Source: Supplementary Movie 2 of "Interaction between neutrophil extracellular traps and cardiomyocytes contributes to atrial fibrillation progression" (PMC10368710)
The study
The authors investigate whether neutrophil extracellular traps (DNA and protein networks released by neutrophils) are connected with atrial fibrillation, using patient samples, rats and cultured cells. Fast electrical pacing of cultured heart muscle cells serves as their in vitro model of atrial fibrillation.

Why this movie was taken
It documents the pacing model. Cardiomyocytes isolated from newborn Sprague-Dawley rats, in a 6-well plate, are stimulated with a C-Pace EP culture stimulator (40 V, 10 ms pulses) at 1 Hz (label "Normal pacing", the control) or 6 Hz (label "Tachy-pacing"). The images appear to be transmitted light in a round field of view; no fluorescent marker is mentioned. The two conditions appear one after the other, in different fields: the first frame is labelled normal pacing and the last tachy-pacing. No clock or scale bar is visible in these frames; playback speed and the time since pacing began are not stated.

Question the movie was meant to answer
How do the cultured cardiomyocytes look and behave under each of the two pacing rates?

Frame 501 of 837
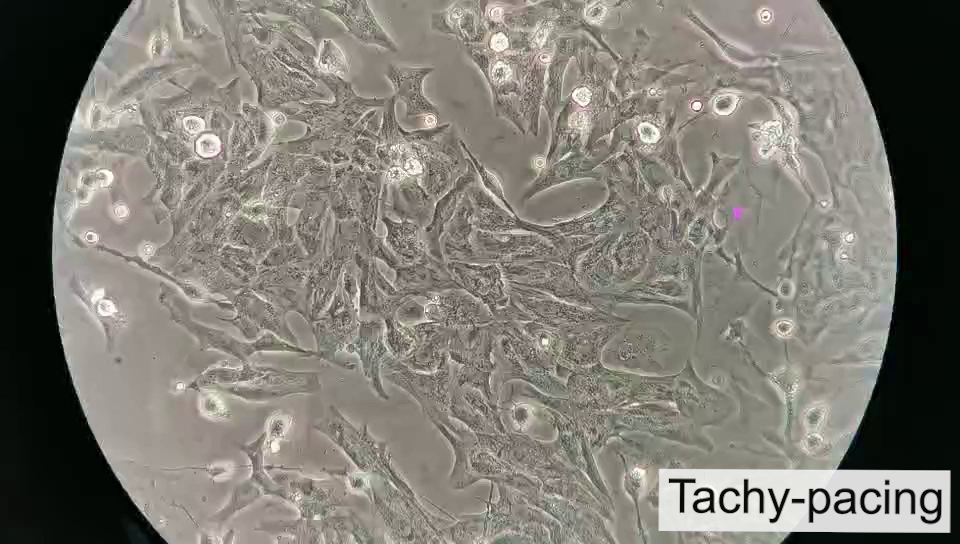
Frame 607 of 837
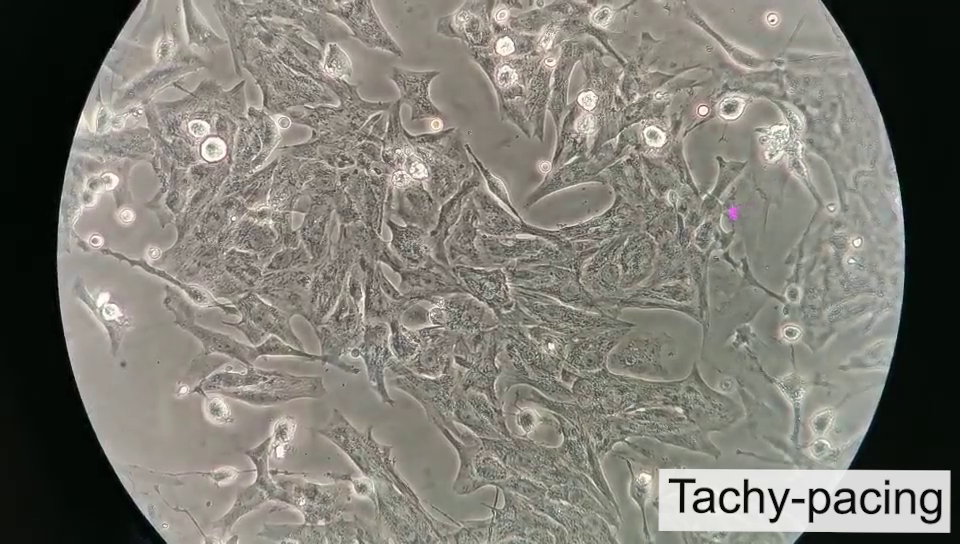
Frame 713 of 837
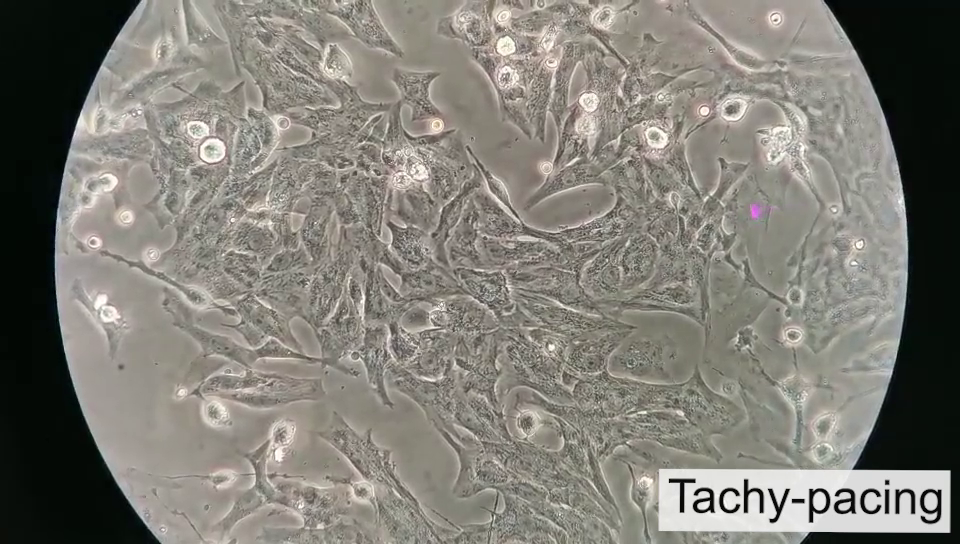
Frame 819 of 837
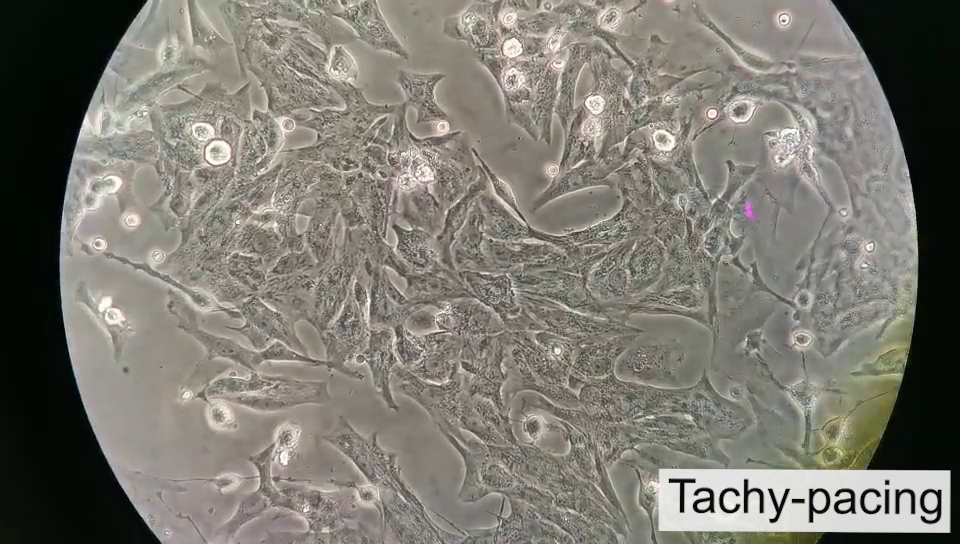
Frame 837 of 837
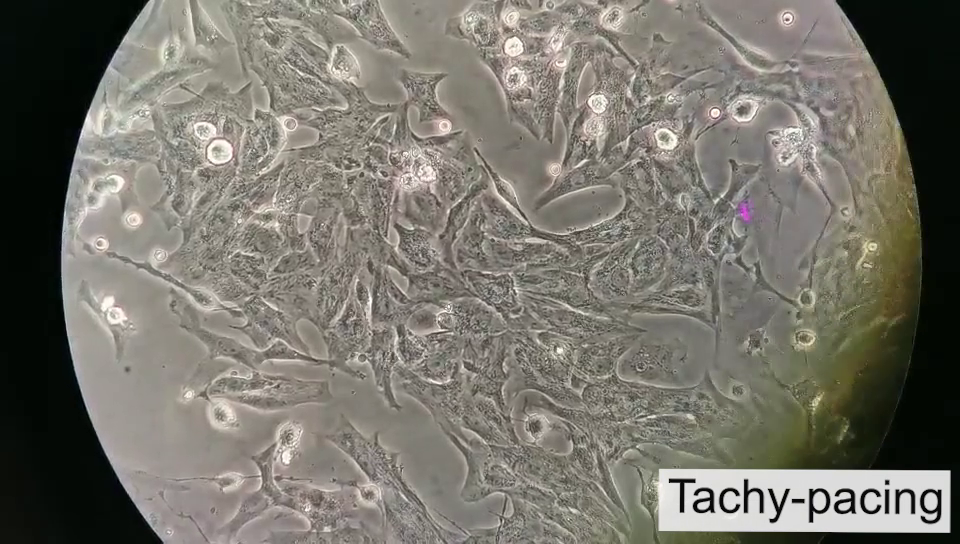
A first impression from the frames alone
Cells labelled 6 Hz contract evenly at about half that rate. The notes record one mat-wide twitch about every 10.3 frames, with no dropped beats. The control's 30-frame spacing suggests about 30 frames per second, so this is about 2.9 beats per second, when 6 Hz pulses would come every 5 frames. The simplest reading is a response to every second pulse. If so, the mechanical load on this atrial fibrillation model is nearer 3 Hz than 6 Hz, although subthreshold pulses could still affect the membrane. The pulses are not marked, so capture is inferred.

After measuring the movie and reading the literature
Fast-paced heart cells drop to half rate
In one clip of rat heart cells labelled as paced 6 times per second, the mat first twitches at nearly that rate with strong and weak beats in turn, then loses the weak beats within about three to four seconds and settles at about three beats per second.

What could not be tested comes first. The pulses are not marked, voltage and calcium were not recorded, the frame rate is not stated, and there is one tachy-paced clip of one field. One test went against a simple account: the late rhythm is not exactly half of 6 Hz at 30 frames per second.

The first reader saw the fast-paced mat twitch about every ten frames. That is right: from about frame 548 the period is 10.28 frames, and 27 of 27 intervals are single. The start of the clip, however, shows a different rhythm. In the first 45 frames the mat moves mainly every 5 frames (4.83-5.49), with strong and weak beats in turn. The weak beat is 0.69 of the strong one, then 0.31, then 0.07, and is compatible with zero in the next five windows, while the strong beat more than doubles. It is there in 4 of 4 quadrants. The control clip shows no such rhythm in 10 of 10 windows, scrambled movement patterns do not give it, and two registrations agree.

The evidence is not uniform. Individual weak beats stand out in only 4 of the first 5 slots. Single sites are noisy, and the strongest sites keep a weak beat after the rest have lost it.

The best reading is that the cells first answer nearly every pulse, alternate, and then answer every second one. The change of rhythm is seen; the link to pulses is inferred. The late period is 2-3% too long for exact 2:1 at the nominal rate, so a spontaneous rhythm near 2.9 Hz remains the chief rival, and the control has a short burst at that spacing. Movement cannot say whether weak beats fail electrically.

The control is also less regular than the reader supposed: 11 of 15 lattice slots are filled, but 11 of 22 onsets lie between them. The 30 frames per second is therefore supported, not established.

The source paper gives pacing settings and no beat rate in the passages, figures and legends read. Alternans growing into 2:1 is known in rabbit myocytes (PMC11466891), and neonatal rat cultures had a calcium ceiling of 2.7 Hz in one study (PMC5943481). The biology is therefore ordinary. What is left as new is its time course in one clip of a fibrillation model whose HL-1 relative is said to follow its pacing (PMC6428932). A stimulus marker with calcium imaging over the first minute at 6 Hz, in several wells, would settle it.

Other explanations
1. Spontaneous or re-entrant rhythm at about 2.9 Hz replacing capture (about 15%). For: late period is not 10.0 frames; early period could be shorter than half the late one; the control has one run of four intervals at 8.6-10.4 frames. Against: 27 of 27 even intervals, and a weak twitch that fades in place at half a period.

2. Electrical 1:1 with mechanical alternans so deep that the weak twitch is invisible. Not excluded; movement cannot test it. It is a variant of the best reading, about one chance in four within it.

3. Tracking, focus, encoder or shake artefact (under 5%). Two registrations agree; sharpness 9.6-11.1 without trend; scrambled patterns fail. Sham slots: -0.09 to 0.08 at 2-4 and 6.5-8 frames, against 0.28 at 5.14; 4.5, 5.5 and 6 frames also give 0.17, 0.27 and 0.18, as expected for a broad twitch, so the slot is located to about half a frame.

4. Harmonic of a sharp 10.28-frame twitch. Rejected early: it exceeds the fundamental there, but late R2 is 0.04-0.06 against 0.79-0.85.

5. True 60 frames/s in this clip, giving 5.8 Hz late (about 5%). The early rhythm would then be near 12 Hz, above the set rate. Not directly testable.

6. Aliasing from reading every second frame: needs a 2.5-frame twitch, 12 Hz at 30 frames/s; implausible (inference).

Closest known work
Nearest: PMC11466891 (opened). Rabbit ventricular myocytes show 'underdamped' action potential alternans that grows at constant pacing and ends in 2:1. Same sequence; differs in species, single-cell voltage and slower pacing.

PMC5943481 (opened): neonatal rat monolayers, maximum calcium cycling 2.7 Hz in controls, alternans and skipped beats at stepwise pacing to 3 Hz. Near the rate reached here; differs in calcium readout and in having no time course in the passages read.

PMC6428932 (opened): HL-1 tachypacing at 5 Hz, states that cells followed the rate. PMC12730019 (opened): rat atrial line said to follow up to 6 Hz. Different cells, and the assumption not met in this clip.

PMC6829298 (opened): HL-1 at 6 Hz, no capture statement in passages read. PMC13484016 (opened): capture monitored in engineered atrial tissue. PMC11458432 (opened): alternans threshold in engineered tissue.

Left as new: only that this happens, with its time course, in one clip of the neonatal-rat 6 Hz fibrillation model. Nine searches found no paper reporting it; they cover titles and abstracts only.

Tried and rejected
Raw frame differences: swamped by camera motion. First registration failed on a library argument. Leading component of unfiltered field: slow edge drift. Exact 10.0-frame late period: rejected. Counting weak-beat maxima: 4 of the first 5 slots, 1 of the other 27; too noisy alone. Single-site test of the weak twitch: false-positive rate about 21% late (58 of 280), so only whole-field and quadrant fits are used. Site-bootstrap errors in a check were too small because they ignore frame noise; replaced by frame resampling. Dropped from my first draft: that the field pulses rather than fast beating may cause the damage; nothing here tests it.

